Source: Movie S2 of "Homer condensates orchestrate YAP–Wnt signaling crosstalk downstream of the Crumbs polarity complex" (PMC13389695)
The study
The authors examine Homer1, Homer2 and Homer3, scaffolding proteins that form tetramers, in epithelial and cancer cell lines. They ask where these proteins localise, how they behave in living cells and how they relate to YAP and Wnt signalling.

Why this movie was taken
It is part of the live-cell description of GFP-tagged Homer proteins under hyperosmotic stress. Human 293T cells stably expressing GFP-Homer1 (about fourfold above the endogenous level) were treated with sorbitol; the study uses 0.4 M to raise osmolarity. The paper describes live imaging of these lines by spinning disk microscopy. There is one greyscale panel, a small magnified field, in which brightness is GFP-Homer1 fluorescence; bright spots are cytoplasmic GFP-Homer1 puncta. No other marker is shown. There are 22 frames; the printed clock runs from 00:00 to 00:21, but its units, and the time since sorbitol was added, are not stated. Scale bar 1 µm.

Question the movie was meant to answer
How do individual GFP-Homer1 puncta behave over time in sorbitol-treated cells, in position, shape, size and number, and in relation to their neighbours?

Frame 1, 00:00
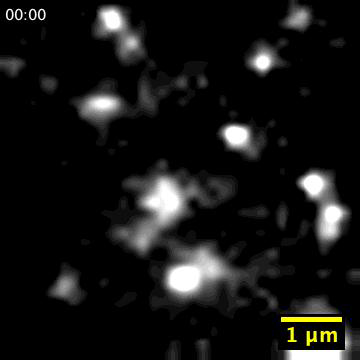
GFP-Homer1 is concentrated in discrete cytoplasmic assemblies in this sorbitol-treated 293T cell. Homer1 is a scaffold: its N-terminal EVH1 domain binds proline-rich motifs in partner proteins, and its C-terminal coiled coil joins subunits into tetramers [PMC10322149]. A tetramer can therefore hold several partners at once, and in reconstituted postsynaptic systems such multivalency helps Homer form condensates with Shank and other scaffolds. Sorbitol draws water out of the cell, shrinking it and crowding its proteins, and in other work this makes many self-associating proteins condense [PMC7948973]. In the study's companion Movie S1, GFP-Homer1 is diffuse before sorbitol and punctate in the first sorbitol frame. Sorbitol therefore probably induced these assemblies too, and overexpression alone is unlikely to explain them.

The assemblies are heterogeneous. Several are compact and roundish, about 0.3–0.6 µm across, so the smallest are near the resolution limit and their roundness proves little. Others sit in close pairs bridged by dimmer signal, and a central, lobed cluster with a dim, irregular surround spans well over a micrometre. These could be droplets meeting or separating, solid-like clumps, or Homer1 on membranes or cytoskeleton. The near-empty background does not exclude a dilute pool, since the contrast appears stretched. The movie will test whether neighbours fuse and round up like liquid, merely touch, split, or stay tethered.

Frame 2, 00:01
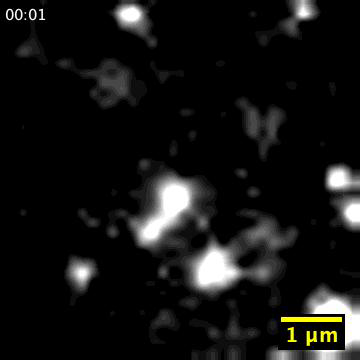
The GFP-Homer1 assemblies become more concentrated in the lower half while moving largely as a group. The central cluster turns from an irregular, hazy patch into a brighter dumbbell of two lobes joined by a neck, and the faint punctum to its lower left becomes compact and brighter. Homer1 could be condensing out of the surrounding haze, or two assemblies could be coalescing, but the bodies may also simply be coming into focus. The lobes have not rounded into one, so tethering is equally possible.

Puncta on opposite sides of the field shift roughly 0.3–0.45 µm in a similar direction, which suggests that the cytoplasm, the whole cell or the stage moved, rather than each punctum being transported separately. The pair near the field edge keeps almost the same spacing and stays as two bodies, so proximity has not led to fusion here.

Meanwhile, two formerly bright puncta in the upper half are replaced by faint, irregular signal. Leaving the focal plane is the likeliest reason, since dissolution would have to be fast and selective. The uppermost pair now appears as one punctum with a tail, so fusion and focus loss both remain open.

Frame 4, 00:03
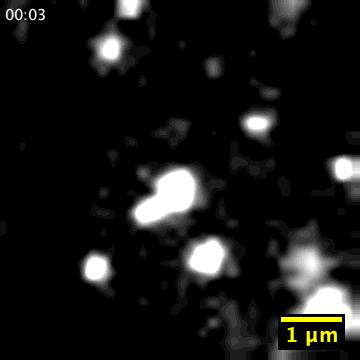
GFP-Homer1 continues to gather into bright, compact bodies, but no contact yet resolves into a clear droplet fusion. The haze around the central pair has shrunk by about a third since 00:01 while its bright area has roughly doubled, as if dim material had condensed or the bodies had come into focus. The lobes first become more distinct while still touching, then a broader neck joins them into a club shape. That could be early coalescence, with Homer1 tetramers exchanging across the contact. However, the unequal lobes have not rounded up, and saturated signal can exaggerate a neck.

The large assembly just below appears at 00:02 as two nearly equal touching bodies, each about 0.6 µm across, before only one remains. That survivor is about 0.64 µm across, whereas a merger should give roughly 0.75 µm. Loss of the partner from the focal plane therefore fits better than fusion.

The upper edge pair also drops to one member, probably because the other drifted out of the field. A different, dim body has appeared beside a very bright assembly lower down at that edge.

The two faded upper puncta return as compact, bright bodies, strengthening the earlier view that they left focus rather than dissolved, although reassembly is not excluded. If the upper-left one is the same punctum, its larger displacement toward its neighbour shows movement beyond the shared drift.

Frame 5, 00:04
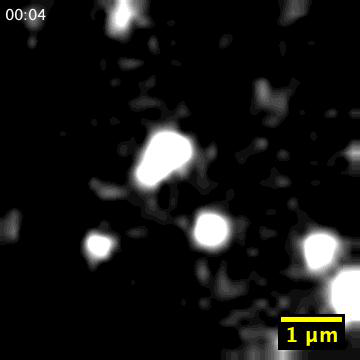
The central GFP-Homer1 pair now looks more like a coalescing body. The neck has filled in, turning the club into a smooth wedge, and its long axis has shortened from roughly 1.25 to 1.15 µm while its width has grown from about 0.70 to 0.76 µm. This would fit fluid-like relaxation, with Homer1 tetramers rearranging across the contact as surface tension removes the narrow waist. One end remains narrower, so rounding is incomplete. Tilting or a focus change could give a similar outline, especially with saturated signal.

The compact assembly below has also become rounder. The dim body that appeared at 00:03 beside the very bright assembly at the field edge is now bright and compact, so the two form a close edge pair that has not fused. Entry into focus explains its change most simply, though growth by Homer1 recruitment is possible. The upper-right punctum again fades to irregular signal, probably through focus loss.

Most assemblies share a drift of about 0.4–0.6 µm, but the central body moves farther than the one below and the edge pair also shifts sideways. Local movement therefore adds to the drift.

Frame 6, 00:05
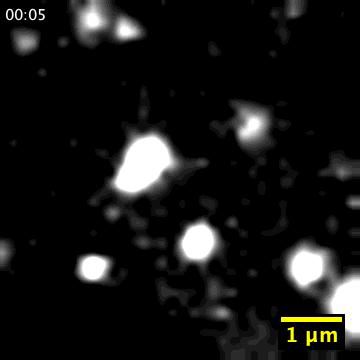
The central GFP-Homer1 body persists as one connected assembly, but its relaxation stays incomplete. Its narrow end has become broader and blunter while its length is almost unchanged, as if Homer1-rich material were redistributing between the former lobes. A shallow indentation remains on one flank, so it has not rounded into a sphere. That fits slow, viscous coalescence, but also two tethered bodies tilting relative to the focal plane.

Elsewhere, proximity still does not mean fusion. The uppermost assembly now shows two peaks about 0.6 µm apart, weakening the earlier fusion option for that pair, although fission is not excluded. The edge pair also stays separate, with a slightly wider spacing and dim signal between its members. The upper-right punctum brightens again, supporting focus loss over dissolution.

Most puncta share a drift of about 0.3–0.5 µm, but their directions differ, and the central body separates from the compact one below by roughly 0.15 µm. Diffusion or local cytoplasmic movement probably adds to the drift.

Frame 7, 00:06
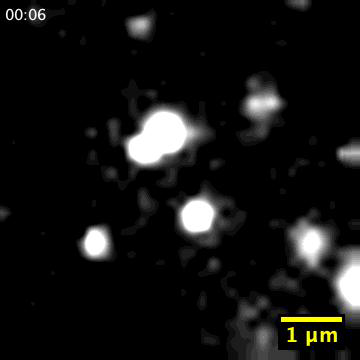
The central GFP-Homer1 body now looks less like a droplet relaxing towards a sphere and more like two assemblies that remain distinct while joined. Its smooth wedge has given way to two rounded lobes, roughly 0.7 and 0.55 µm across, with notches on both flanks, while its overall length has barely changed. Surface tension alone would not normally recreate a waist, so my earlier coalescence reading is weakened. The lobes are probably tethered or only partly merged, perhaps through Homer1 tetramers or shared partners, and the filled neck may have reflected tilt, focus or saturation. A start of fission is possible, but they have not separated.

Most puncta share a drift of about 0.4 µm. The central body also shifts sideways and moves roughly 0.1 µm closer to the compact assembly below, nearly reversing its previous separation. That back-and-forth fits constrained local jostling better than directed transport. The compact assembly keeps its size, and the edge pair still has not fused.

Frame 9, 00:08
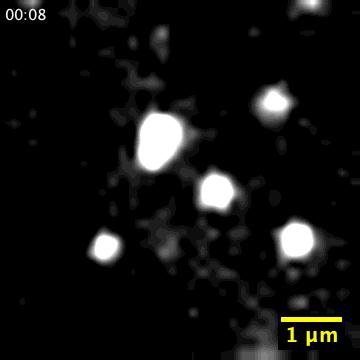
The central GFP-Homer1 body again moves towards a more compact shape. Its two lobes lose their notches, first on one flank and then on the other, and its length falls progressively from about 1.15 to 0.95 µm, leaving a smooth egg shape. This revives the coalescence reading that I weakened at 00:06: Homer1 tetramers may be rearranging slowly across a viscous contact. However, the body also turns by roughly 30°, so tilting of a tethered pair could shorten its outline too, and saturation could hide the neck.

The shared drift largely subsides, exposing individual movement. The compact assembly below shifts about 0.5 µm, coming nearer both the central body and the edge punctum without touching either, which fits local diffusion or cytoplasmic flow.

The edge punctum becomes brighter and rounder as its larger neighbour disappears. Fusion is possible, but dim signal left at the field edge makes exit or focus loss likelier. The upper-right punctum almost vanishes and then returns, again favouring focus changes over dissolution.

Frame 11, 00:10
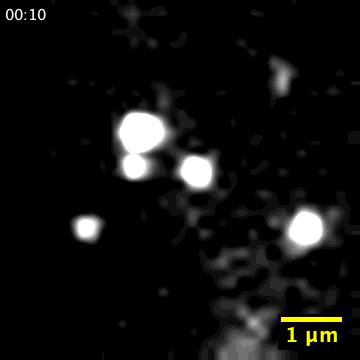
The central GFP-Homer1 assembly comes apart instead of completing fusion. By 00:09 its egg shape is replaced by a round body about 0.7 µm across and a smaller one of roughly 0.4 µm, with a gap between them where the narrow end had been. By 00:10 their centres have closed from about 0.77 to 0.57 µm and their edges touch, yet both keep rounded outlines. This weakens the coalescence reading I revived at 00:08: the smooth egg was more likely two distinct bodies seen tilted or overlapping. Weak Homer1-mediated links or shared confinement could let them part and meet again. True fission, or the smaller body entering focus as the larger one rounds, remains possible.

The compact assembly moves about 0.4 µm roughly with this pair without touching it. Its distance from the edge punctum grows from about 1.55 to 2.0 µm, so drift differs locally. The upper-right punctum fades again, consistent with another focus change.

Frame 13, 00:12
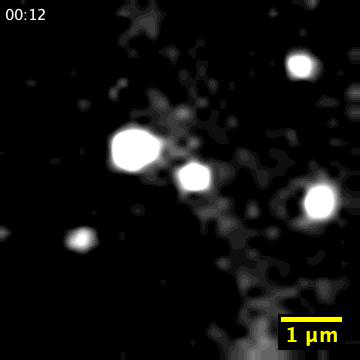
The central GFP-Homer1 pair probably fuses. By 00:11 the smaller body that touched its larger neighbour is gone, and a single compact body, about 0.8 µm across, remains through 00:12 without notch or neck. Its size fits a merger. At half-maximum brightness, bodies of about 0.77 and 0.53 µm at 00:09 should make a sphere of about 0.84 µm, and the body measures 0.82 µm. It therefore has over 90% of the combined volume expected and about a fifth more than the larger partner had at 00:09. Its centre also moves roughly 0.2 µm towards its former partner. Homer1 tetramers would then have mixed across the contact within one frame, as in a liquid-like condensate. The partner could still lie above or below it, as after the egg shape at 00:08, and saturation limits the size estimate.

The compact neighbour stays separate. From 00:11 to 00:12 the upper-right and edge puncta shift about 0.4–0.5 µm in the same direction while the central body barely moves, suggesting regional cytoplasmic flow. The upper-right punctum's compact return again favours focus changes over dissolution.

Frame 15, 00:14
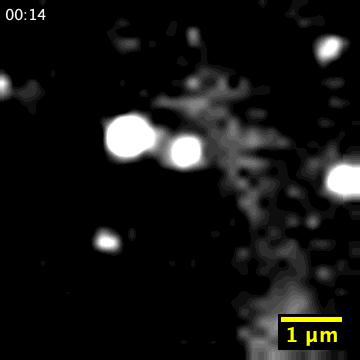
The central GFP-Homer1 body stays single, which modestly strengthens the fusion reading from 00:12. Its lost partner has not reappeared in four successive frames, and its brightness and area stay steady, as a finished merger might. Its bright core remains about 0.7–0.75 µm across but does not round up steadily, being diamond-like at 00:13 and slightly oval at 00:14, so its shape adds no evidence for relaxation. Saturation hides its interior, so a partner directly above or below it is not excluded.

Its compact neighbour now becomes the next close partner. Their spacing holds near 1.1 µm until 00:13, then shortens to about 0.95 µm, mostly as the neighbour shifts, and dim signal spans the gap. Homer1 could be linking them, but blur overlapping from two bright bodies could do the same, and both keep separate outlines.

The upper-right punctum, the punctum at the right field edge and the dim lower one each move about 0.4–0.55 µm over the interval, but the lower one takes a different direction, so local motion or flow outweighs any shared drift. The upper-right punctum again dims and recovers, fitting focus changes.

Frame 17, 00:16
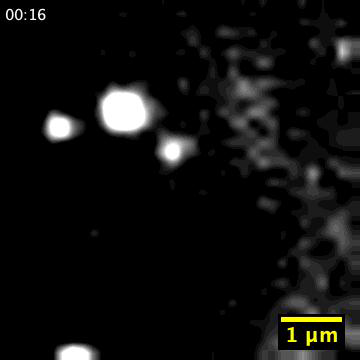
The central GFP-Homer1 body and its compact neighbour part without fusing, so their closeness at 00:14 was a passing encounter. By 00:15 their spacing has grown from about 1.0 to 1.1 µm and the dim bridge is gone, mainly because the central body shifts roughly 0.4 µm. At 00:16 they are slightly closer again, but with no clear bridge. This favours overlapping blur or a weak, transient link over a stable Homer1 tether. The neighbour also dims and its bright core shrinks, as focus loss would produce, though loss of material is possible.

The central body stays single and about 0.75 µm wide, still consistent with the earlier fusion. A small punctum, probably the one at the left edge at 00:14, approaches it in two similar steps of about 0.6 µm, cutting their spacing from roughly 2.2 to 1.1 µm. The central body moves differently, so shared drift cannot explain this. Local flow, diffusion or transport could, and two steps cannot separate them.

The lower punctum breaks into faint signal and then almost vanishes, through defocus or dissolution.

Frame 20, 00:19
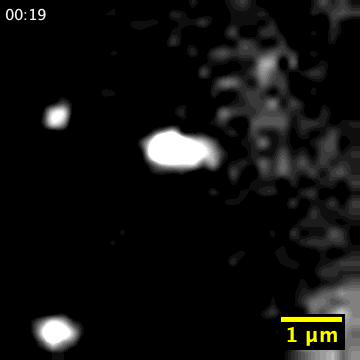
The central GFP-Homer1 body and its compact neighbour come back into contact, so my 00:16 reading of a closed, passing encounter was premature. By 00:17 the central body has moved about 0.5 µm and their spacing has fallen from roughly 1.05 to 0.67 µm, with a notched neck joining two bright lobes. By 00:18 both have moved a further 0.6 µm in the same direction at nearly constant spacing, which suggests they are linked, perhaps by Homer1 tetramers or shared partners, although common flow could also carry them.

The smaller lobe is dim at 00:18, when the bright core is only about 0.8 µm long, and by 00:19 the core has lengthened again to a wedge of about 1.0 µm with a shoulder and a dim tip. This dimming and partial return fits focus change better than steady merging. The wedge's apparent volume is also only about two-thirds of the two lobes at 00:17, so material is missing from view. Homer1 may still be mixing across the contact, but this body has not rounded.

The small punctum that had approached barely moves, yet its distance from the central body grows to about 2.0 µm, arguing against sustained directed approach. The vanished lower punctum shows faintly again at 00:17 before being lost, and the lowest one dims, then returns compact, both fitting focus changes.

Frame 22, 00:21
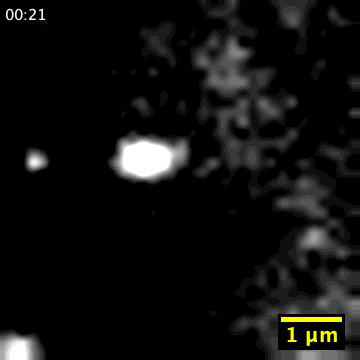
The central GFP-Homer1 assembly ends as one slightly more compact but still elongated body, so its second contact has not visibly completed fusion. Its bright core passes from a notched wedge to a teardrop at 00:20 and an ellipse at 00:21, shortening from about 1.0 to 0.8 µm. Most of that change comes by 00:20, after which the dimmer outline stays near 1.1 by 0.65 µm. A droplet conserving volume should widen as it shortens, but this one widens only slightly and holds no more apparent volume than the larger lobe alone had at 00:17. Slow, viscous merging is possible, but the persistent dim shoulder could be the partner tilting or leaving focus.

The central and lower assemblies shift similarly, most strongly from 00:20 to 00:21 (about 0.6 µm), suggesting shared drift. The small punctum takes a different path, and its distance from the central body goes from about 2.1 to 2.15 to 1.9 µm, again fitting local jostling. It also dims, through defocus or material loss, while the lower punctum is cut off by the field edge. Overall, Homer1 assemblies are mobile and make changing contacts. The 00:10–00:11 contact probably fused, whereas this later one remains unresolved.

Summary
Homer1 tetramers can bind several partners at once, and sorbitol crowds the cytoplasm, which favours condensation. GFP-Homer1 is already in puncta at 00:00, so this movie shows how they behave, not how they form. Companion Movie S1 supplies that: GFP-Homer1 is diffuse before sorbitol, punctate in the first sorbitol frame, and largely diffuse again after the sorbitol label ends. Here, a hazy central cluster becomes a bright club (00:03), then a wedge (00:04), regains two lobes (00:06), becomes egg-shaped (00:08), and appears as two bodies (00:09) that touch again (00:10). From 00:11 a single body remains, with over 90% of the volume expected from a merger, so fusion is probable. This body nears a compact neighbour (00:14), parts from it (00:15), rejoins it (00:17), and ends as an ellipse with a dim shoulder (00:21), without clear fusion. Puncta share part of their drift but also move individually, so flow and local jostling probably combine. Several fade and return, favouring focus changes over dissolution. The system looks like mobile, sticky condensates that can fuse, but often touch without doing so.

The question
The movie answers this partly. Position is clearest: puncta often move 0.2–0.6 µm per frame, and their spacings change. Neighbours meet, part and meet again (00:09–00:10, 00:14–00:17), so closeness does not ensure fusion. Isolated puncta usually stay compact, while touching ones become lobed, wedge-shaped or elliptical. The best fusion is 00:10–00:11, where the size fits a merger and the partner does not visibly return. The authors present this movie as fusion, which agrees. The contact of 00:17–00:21 is weaker, because the final body lacks the added volume, and the pair at 00:02–00:03 more likely lost a member from view. A single plane with saturated signal can still hide a partner. Fewer bright puncta remain at 00:21 than at 00:00, but exit from the field and defocus prevent a reliable count. In Movie S1, detected puncta first rise to about 195, then fall to about 100 while their median area roughly doubles. That coarsening fits fusion, though growth of large puncta at the expense of small ones could add to it. Unknown clock units prevent rates.

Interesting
1. One contact resolves within a frame, while others break or stay unrounded for several frames. Homer1 assemblies may be viscous, gel-like, or coated by partners that resist mixing. Reconstituted postsynaptic condensates containing Homer3 are viscous, and about 45% of their Homer3 is immobile [PMC12141447], but their composition differs. Confidence is moderate for the contacts and low for the cause. Fast unsaturated 3D imaging, FRAP within puncta, and two-colour Homer1 mixing could test this.

2. The final body, about 1.1 by 0.65 µm at half-maximum brightness, has no more apparent volume than the single body before the second contact, although a merger should add material. Homer1 may be lost or compacted, but defocus is likelier. Confidence is low. Integrated intensity through full z-stacks would separate these.

3. Dim, mesh-like signal spreads along one side from about 00:11 and persists to 00:21, beside a nearly empty region. It could be a dilute pool, fine unresolved condensates, or membrane- or cytoskeleton-associated Homer1 entering view. In Movie S1, fine speckle fills the cytoplasm early in sorbitol, and the nuclear region is dimmer. The empty side here may be nucleus, excluded cytoplasm or cell exterior. Attachment is worth testing, because other hyperosmotic condensates (DCP1A) are tethered to the ER [PMC12262303]. Confidence is low, since contrast processing could create the texture. Raw images with nuclear, membrane, ER and actin markers would test this.

